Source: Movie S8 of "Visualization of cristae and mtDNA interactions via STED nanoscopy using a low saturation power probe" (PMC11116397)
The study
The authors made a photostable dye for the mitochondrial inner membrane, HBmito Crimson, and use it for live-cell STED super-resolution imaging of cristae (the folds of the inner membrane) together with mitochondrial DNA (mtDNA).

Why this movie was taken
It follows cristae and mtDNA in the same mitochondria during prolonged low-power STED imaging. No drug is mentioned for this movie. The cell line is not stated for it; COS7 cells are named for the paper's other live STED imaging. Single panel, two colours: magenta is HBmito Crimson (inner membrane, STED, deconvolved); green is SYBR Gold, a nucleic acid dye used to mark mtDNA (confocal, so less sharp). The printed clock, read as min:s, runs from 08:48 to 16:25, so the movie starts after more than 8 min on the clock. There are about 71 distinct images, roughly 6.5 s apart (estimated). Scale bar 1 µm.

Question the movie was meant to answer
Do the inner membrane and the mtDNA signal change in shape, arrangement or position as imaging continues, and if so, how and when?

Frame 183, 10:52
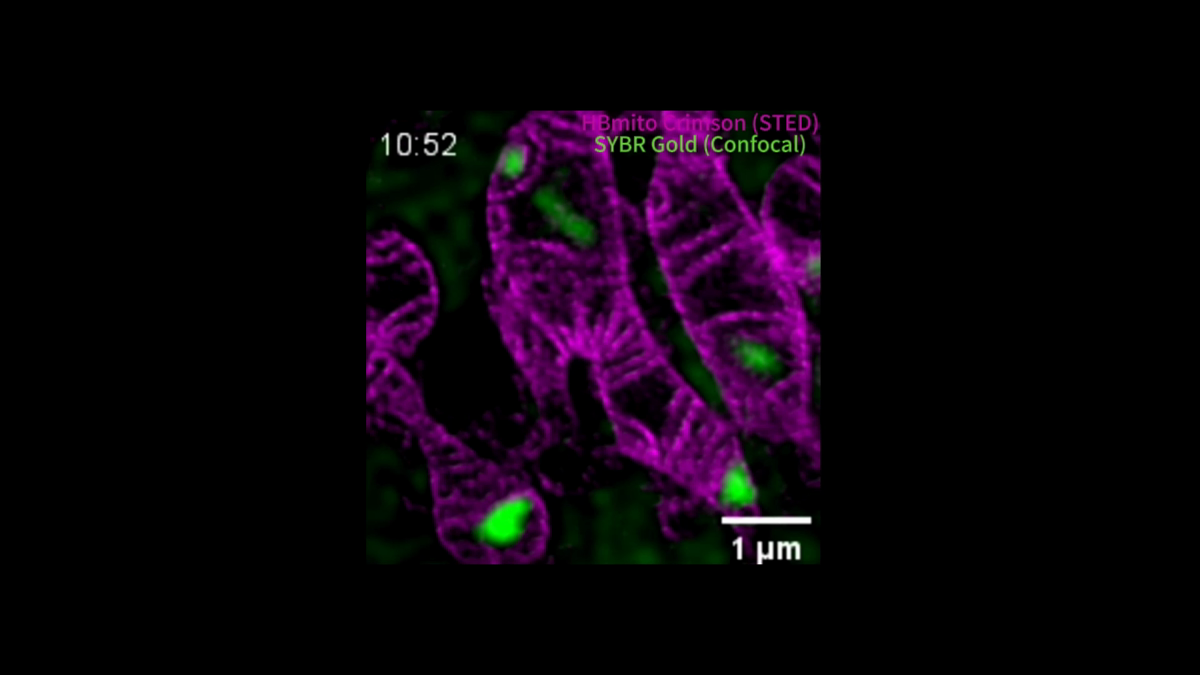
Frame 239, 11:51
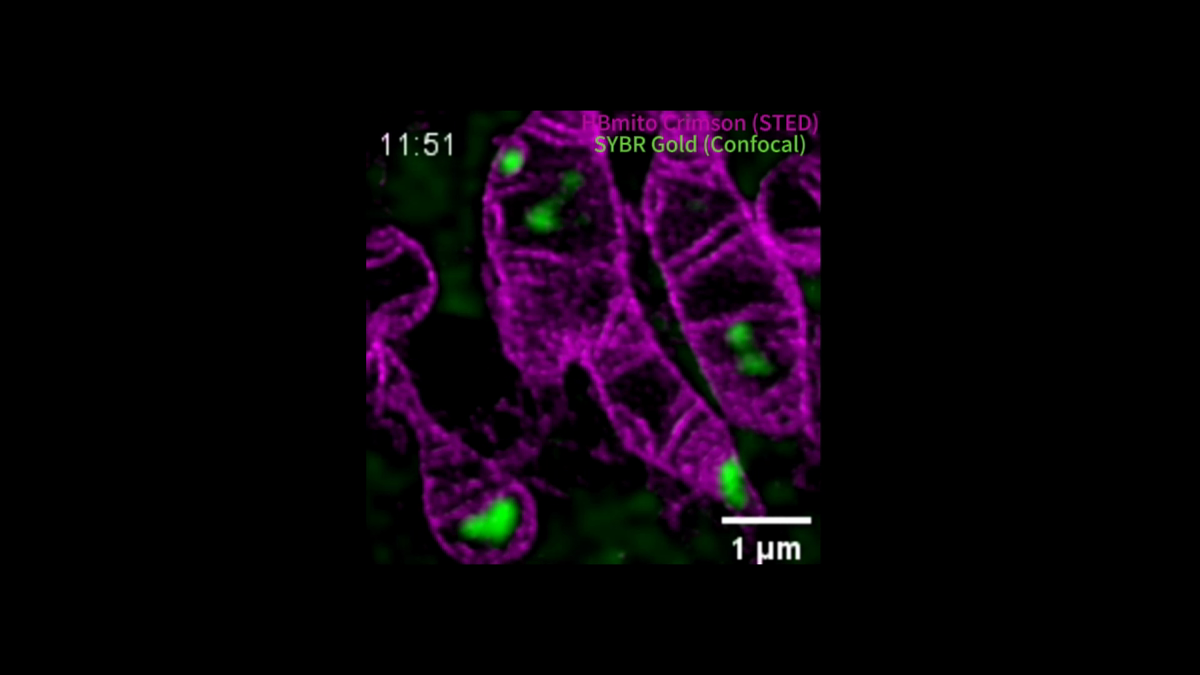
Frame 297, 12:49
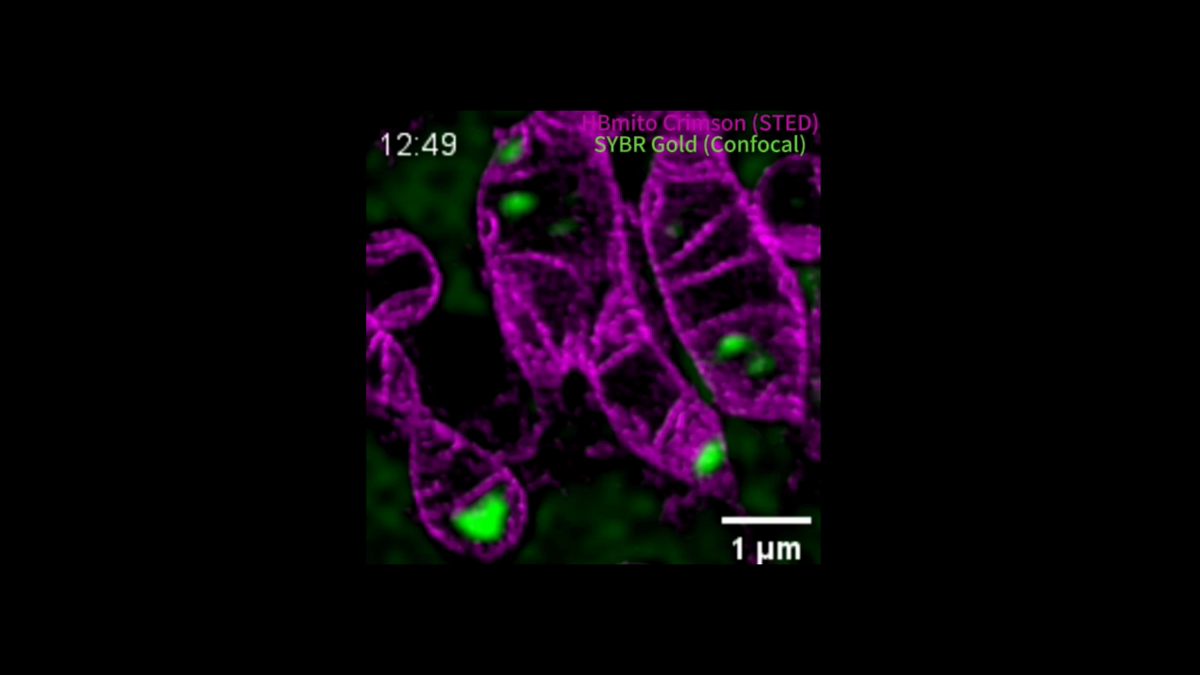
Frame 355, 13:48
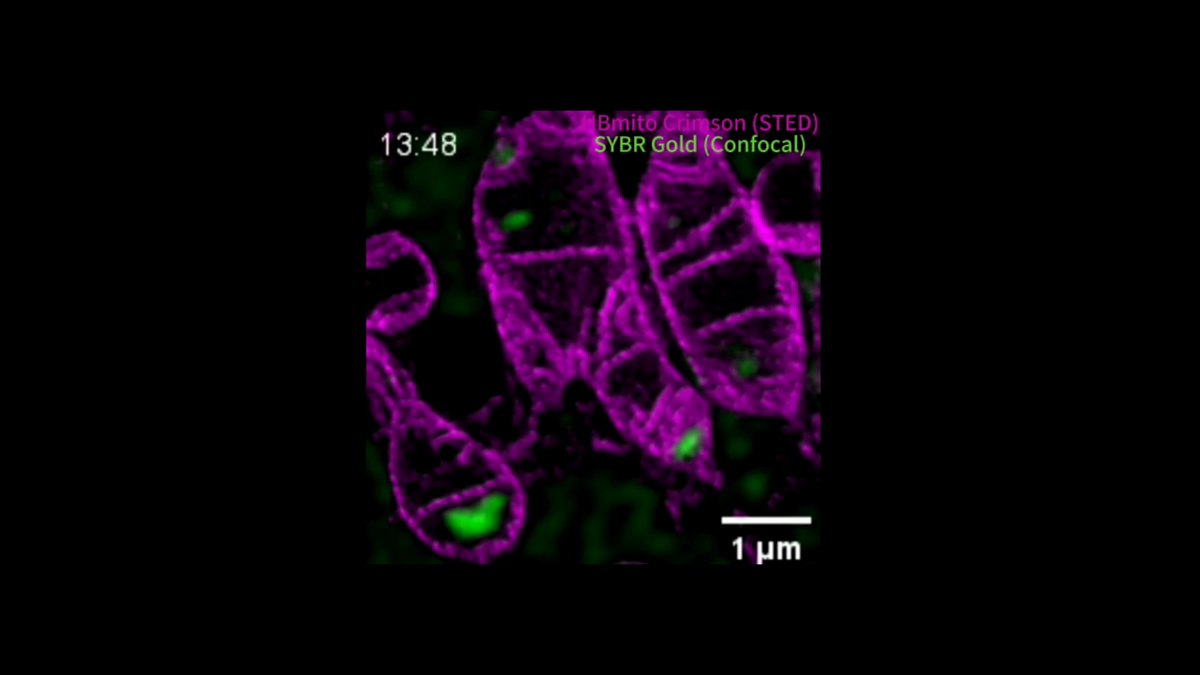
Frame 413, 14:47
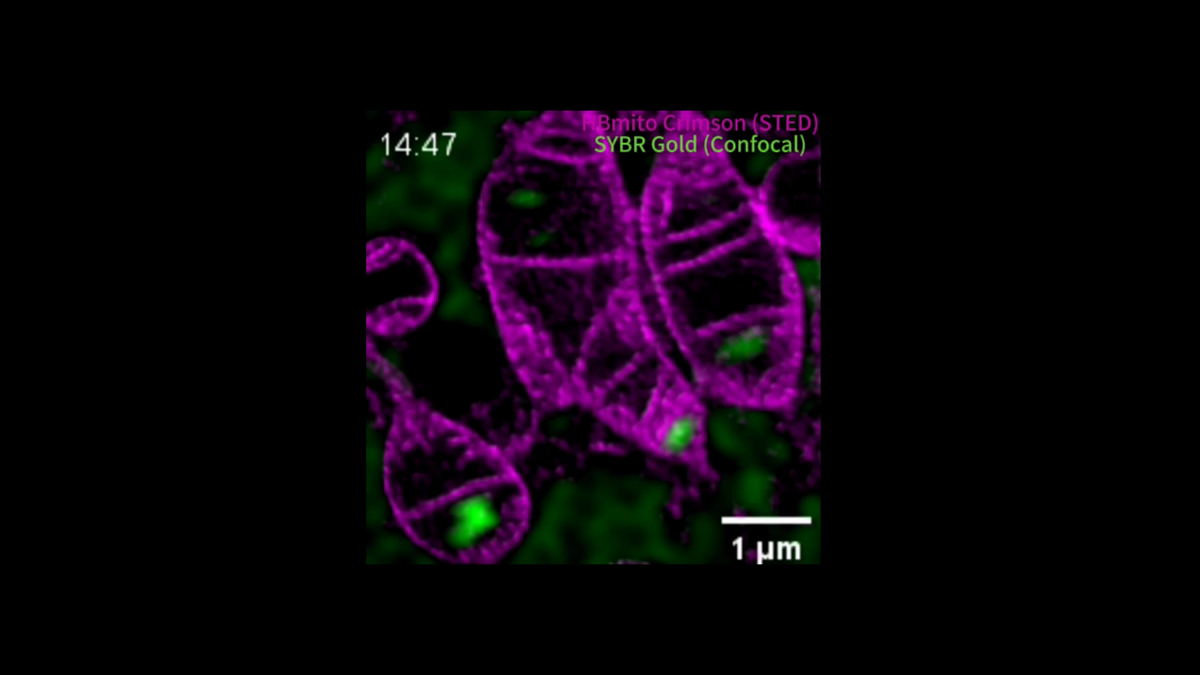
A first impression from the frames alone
Each main mtDNA group acquires one long septum beside it. Three separately outlined mitochondria reach the same layout. A nearly full-width crista lies just below the upper foci, just above the right-hand cluster and just above the lower-left cluster. The septa sharpen at different times: right-hand by about 10:45-10:52, lower-left by about 12:49, upper fully straight by about 13:22-13:29. The notes treat septa as general coarsening. The repeated position beside mtDNA suggests, as inference, that a nucleoid-filled matrix zone stops neighbouring cristae from coalescing past it, or that surviving cristae are anchored near nucleoids. With three examples, chance is possible.

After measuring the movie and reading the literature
Surviving inner-membrane walls border some mtDNA pockets
As mitochondria swell and lose most inner folds during long imaging, a long cross-wall borders the DNA pocket in three of them, but one other bright DNA spot gets no such wall, one wall faces a DNA-free space, and wall positions are not shown to be closer to DNA than chance.

The tests that would make this a finding did not support it. Septa are not shown to sit nearer mtDNA than random positions (three septa; rank fractions 0.21-0.46). They do not move with mtDNA image by image in two of three mitochondria. Cells without mtDNA, labels for anchoring proteins and 3D data do not exist here, so blocking or anchoring by nucleoids is untested.

What is seen is simpler. Healthy mitochondria keep mtDNA in gaps between stacks of inner-membrane folds, as earlier live imaging described and movie S6 shows. In movie S8 the organelles swell and the stacks fade. In three of three named mitochondria a long cross-wall then stands at the border of the mtDNA pocket. The right wall strengthens gradually from about 10 min, the lower-left and upper ones steeply between about 12:40 and 13:20.

The wider claim fails on counting. Of four bright mtDNA groups, one, at the tip of the middle branch, keeps a stack and gains no lone wall. The right mitochondrion has three walls, and the second faces a space empty of mtDNA for most of the movie.

I favour, at about 60%, that walls are remnants of the edges of old stacks. In the upper mitochondrion the DNA pocket existed from the first image and the stack behind it faded fourfold. In the lower-left a broad membrane band facing the DNA narrows to one line. In the right the wall appears as an empty space opens on its far side. But a direct comparison of late walls with early stack edges did not beat chance: 0.02-0.03 µm in the right, 0.22-0.27 in the upper, 0.05-0.31 in the lower-left. Single folds cannot be followed through the dense phase, so this remains inference, and chance neighbourhood is a serious rival.

Other movies are mixed. In S9 one wall beside mtDNA persists, while in the neighbour walls are drawn aside and mtDNA groups meet. In S10 one focus stays walled off, while the main group has no walls.

The source paper shows these three walls in Fig. 5a, plots the widening of one and says folds partition mtDNA. Fig. S17 shows similar walls after drug-induced apoptosis; Fig. S13 adds nothing on their placement. The nearest paper, PMC9907107, already proposes folds as barriers between nucleoids. Only the stack-to-wall sequence in three mitochondria of one movie is left as new.

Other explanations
1. Chance neighbourhood, about 20%: few septa in short organelles, so a wall often lies near some mtDNA. For: rank fractions up to 0.46 and the upper case at chance. Against: persistent border position in 3 of 3.
2. mtDNA-filled matrix stops coalescence, or cristae are anchored near nucleoids (the reader's reading), about 10%. For: stable border positions; lower-left level correlation 0.87. Against: no step-by-step co-movement in 2 of 3, septa beside DNA-free voids, 1 of 4 bright groups without a lone septum, septa beside mtDNA lost in S9. Its needed tests (mtDNA-depleted cells, MIC60/TFAM labels, 3D, many mitochondria) cannot be run here.
3. Walls confine mtDNA rather than mtDNA placing walls: compatible with the best explanation and already proposed. Late green beyond the right septum suggests incomplete confinement, or entry from another plane.
4. Focus or deconvolution artefact, <5%: septa last dozens of images and sharpen at different times in one field. Tilting of a crista into the focal plane is not excluded for any single septum. The remaining few per cent is unassigned.

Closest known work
Nearest: PMC9907107 (opened, passages). Same: live STED with mtDNA 'trapped within the larger voids between groups of densely stacked cristae', lamellar cristae proposed as diffusion barriers that separate nucleoids; also swelling and remodelling under light or BAX. Differs: the passages read do not follow a stack down to a lone septum beside mtDNA. Left as new: only that sequence, in 3 mitochondria of one movie.
PMC6712041 (opened, passages). Same: voids between cristae groups generally hold nucleoids. Differs: short sequences, no damage.
PMC11385563 (opened, passages), commentary on the source. Same: cristae compartmentalise the matrix. Differs: no septum layout.
PMC11608329 (opened, passages). Nucleoid distribution and nucleoid-cristae proximity change with OPA1 loss; no septum formation in passages read.
PMC13335114 (opened, passages). Light stress causes swelling and cristae remodelling; no mtDNA septum result in passages returned.
PMC13627768 (opened, passages). Review of pearling and nucleoids; different process.
PMC6120664 (search result only). mtDNA release in apoptosis.

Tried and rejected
The first random-position test used the whole axis; in the right mitochondrion its mtDNA zone spanned 0.36-2.85 µm, so it was redone within each organelle at three thresholds. The early-edge inheritance test and the co-movement test gave no support beyond chance, except lower-left level co-drift. In the edge test the upper 'top' wall was read off at 0.28 µm, next to its search limit, and is not used. Tracing one crista through the dense phase was not possible. Crossing of the right septum by mtDNA stays open because only one plane is seen.

